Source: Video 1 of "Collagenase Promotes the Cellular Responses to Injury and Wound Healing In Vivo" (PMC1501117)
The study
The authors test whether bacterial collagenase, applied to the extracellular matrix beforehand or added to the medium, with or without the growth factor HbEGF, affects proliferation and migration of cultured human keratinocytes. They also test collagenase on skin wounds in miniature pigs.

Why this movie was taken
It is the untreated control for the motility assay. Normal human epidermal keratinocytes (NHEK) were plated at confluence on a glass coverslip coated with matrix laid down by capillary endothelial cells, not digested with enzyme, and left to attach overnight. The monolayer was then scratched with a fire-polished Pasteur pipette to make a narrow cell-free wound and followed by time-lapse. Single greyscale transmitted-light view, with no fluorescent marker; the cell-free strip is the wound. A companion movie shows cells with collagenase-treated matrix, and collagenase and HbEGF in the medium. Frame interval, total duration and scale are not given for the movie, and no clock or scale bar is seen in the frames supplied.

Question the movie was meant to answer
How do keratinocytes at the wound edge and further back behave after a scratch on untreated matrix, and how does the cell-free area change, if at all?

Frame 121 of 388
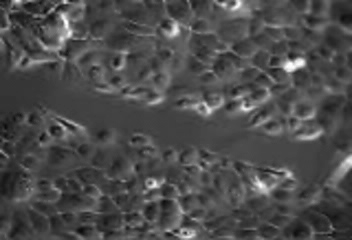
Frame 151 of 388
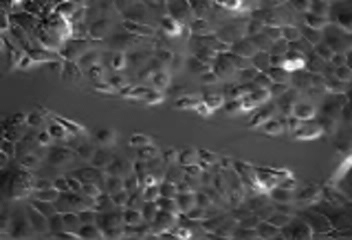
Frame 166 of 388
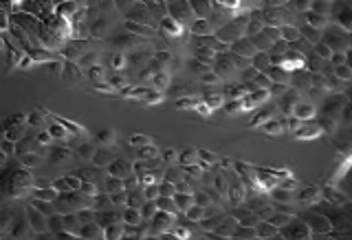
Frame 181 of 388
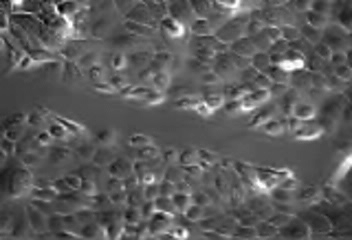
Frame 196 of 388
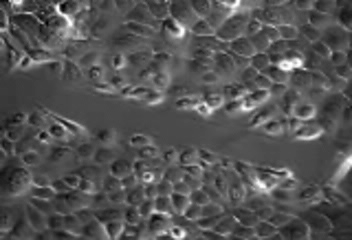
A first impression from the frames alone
A frozen wound-edge row stands in front of a motile sheet, as if the edge were a wall. Seen: individual margin cells (the elongated lower-margin cell, the spiky bright cells, the refractile upper-margin row) keep almost the same outline and internal pattern from first to last frame. Cells one to two rows behind the lower margin move collectively toward them, and the round cell travels well over a cell width. Established: living free-edge epithelial cells normally ruffle or shuttle even when they do not advance. Inference: the edge row may be dead, fixed-like or detached remnants left by the pipette. The control would then measure followers blocked by a wall of corpses, not slow migration of healthy edge cells. Very firm anchorage on undigested matrix is the main alternative. Collagenase could then help by releasing or clearing this rim as well as by stimulating motility.

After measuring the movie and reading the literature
A motionless scratch rim beside moving cells
In the untreated skin-cell scratch movie most cells lining the scratch stay in place with almost unchanged detail while cells further back move, and on the lower left they move towards the gap; the rim may be injured or dead, but no viability stain was used and it was not shown to act as a wall.

What cannot be settled comes first. Whether the rim cells are dead, why they stop, and whether they block the cells behind need a viability dye after scratching and a barrier-removal gap on the same matrix. Neither exists here, and there is only one control movie.

What is seen is narrower than the first reader's picture. The movie is 26 images, each held for about 15 frames. Among unselected patches lining the scratch, 19 of 28 keep place and internal detail from first to last image (10/12 upper, 9/16 lower), against 1 of 90 patches 50-80 pixels back. My earlier choice of cells by eye gave 17 of 19, which flatters the effect. The gap does not close. Compression cannot explain this, because cells further back change in the same images.

On the lower left the sheet moves towards the gap: 110 of 120 tracks more than 45 pixels back advance by over 3 pixels, and the movement falls from about 16 to 2 pixels at the rim. That resembles cells piling against something. Three results go against a simple wall. The lower-left rim is the least static by the end (5 of 10 patches, from 8 of 10 at image 10). Twenty-two of 88 lower-rim tracks themselves move gapward. On the upper side, where the rim is most static, followers show no net approach (48 tracks towards, 50 away, of 199).

In the collagenase and HbEGF movie, margins approach by roughly 14-39 pixels. None of 36 rim patches is static, but uncorrected drift could give that alone, and one dish per condition cannot separate treatment from scratch damage.

I favour a rim of injured, non-motile cells left by the pipette (about 65%), mostly dead at about 40%. Neighbours moving on the same matrix weaken firm anchoring as the whole answer; visible nuclei and the lack of visible lysis weaken death. That the rim holds back followers is about 25%; that collagenase works by clearing it is an untested inference.

The paper says edge cells in all conditions fan out and crawl, which most of this control rim does not do. Its Figure 1A/B shows, unremarked, similar unchanged lower-margin cells at 120 minutes, though part of the opposite edge looks active; the treated panels C/D show spread edges. The nearest paper I opened, PMC3167843, reports delayed death after scratching and slower edges behind a chemically killed border in mammary cells. What is left as new is one keratinocyte example, and a caution that covered area may score an injured rim as slow migration.

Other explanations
1. Living rim cells firmly anchored on undigested matrix (about 20%). For: treated margins move; nuclei look intact. Against: neighbours on the same matrix move; no ruffling seen, though resolution is low.
2. Scratched floor: matrix removed from the gap, so living edge cells have no substrate (about 10% as sole cause, may add to others). Against: predicts ruffling or shuttling in place, not unchanged internal detail.
3. Codec or repeated-frame artefact (under 3%). Against: only distinct images used; at the same refreshes 89/90 patches 50-80 px back change.
4. Whole field dying or fixed (under 2%). Against: followers move and reshape.
5. Ordinary confluent-sheet flow, not movement halted by a rim. Fits the upper side (48 gapward, 50 away of 199) and the sideways component on the lower side; weaker for the lower left (110/120 gapward).
6. Dish-to-dish difference in scratch damage or image interval explains the treated-control contrast. Not excluded: one movie each, intervals unknown. Interval-free comparison: in the control, rim and rear decorrelate at very different rates; in the treated movie at similar rates (not drift-corrected).

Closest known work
Nearest opened: PMC3167843, mouse mammary epithelial sheets. Live/dead staining shows latent death over hours after a classical scratch (Fig. S2, by its legend); a peroxide gradient gave a dead border 1-4 rows deep and free-edge movement was significantly inhibited. Same: damaged rim with poor edge advance. Differs: attributed to inhibitory or damaging chemistry, not to an obstacle; no keratinocytes or collagenase.
Left as new: only the description in human keratinocytes on endothelial matrix of a mostly static rim beside moving followers, in one control movie.
PMC7723264 (opened in part): mouse skin keratinocytes bypass immobile obstacles such as hair follicles; obstacles are not the rim.
PMC8064576 (opened in part): endothelial scratch v barrier removal; no frozen rim in passages read.
PMC5810785, PMC3795020, PMC9138674: abstract or opening only; alternatives to scratching.
All ten searches were used; they reach titles and abstracts only, so absence is weak evidence.

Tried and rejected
- Frame-to-frame variance: unsuitable, most frames repeat; 26 distinct images used.
- Hand-picked cells as the main count (17/19): replaced by an unselected grid (19/28), which is weaker.
- Narrow +/-4 px match in the treated movie (0/137; 0/36): drift makes it misleading; an 18 px search was added, with its chance rate (31/200 control, 20/200 treated).
- Drift from floor specks and a bright sphere: tracking unreliable (minimum correlation 0.15-0.56); approach of opposed margins used instead.
- Column-wise gap width: noisy.
- Treated-movie segments with remnants failing to close: suggestive only (approach 14-27 px for x<250, 36-39 px beyond), confounded by gap shape and drift; not claimed.

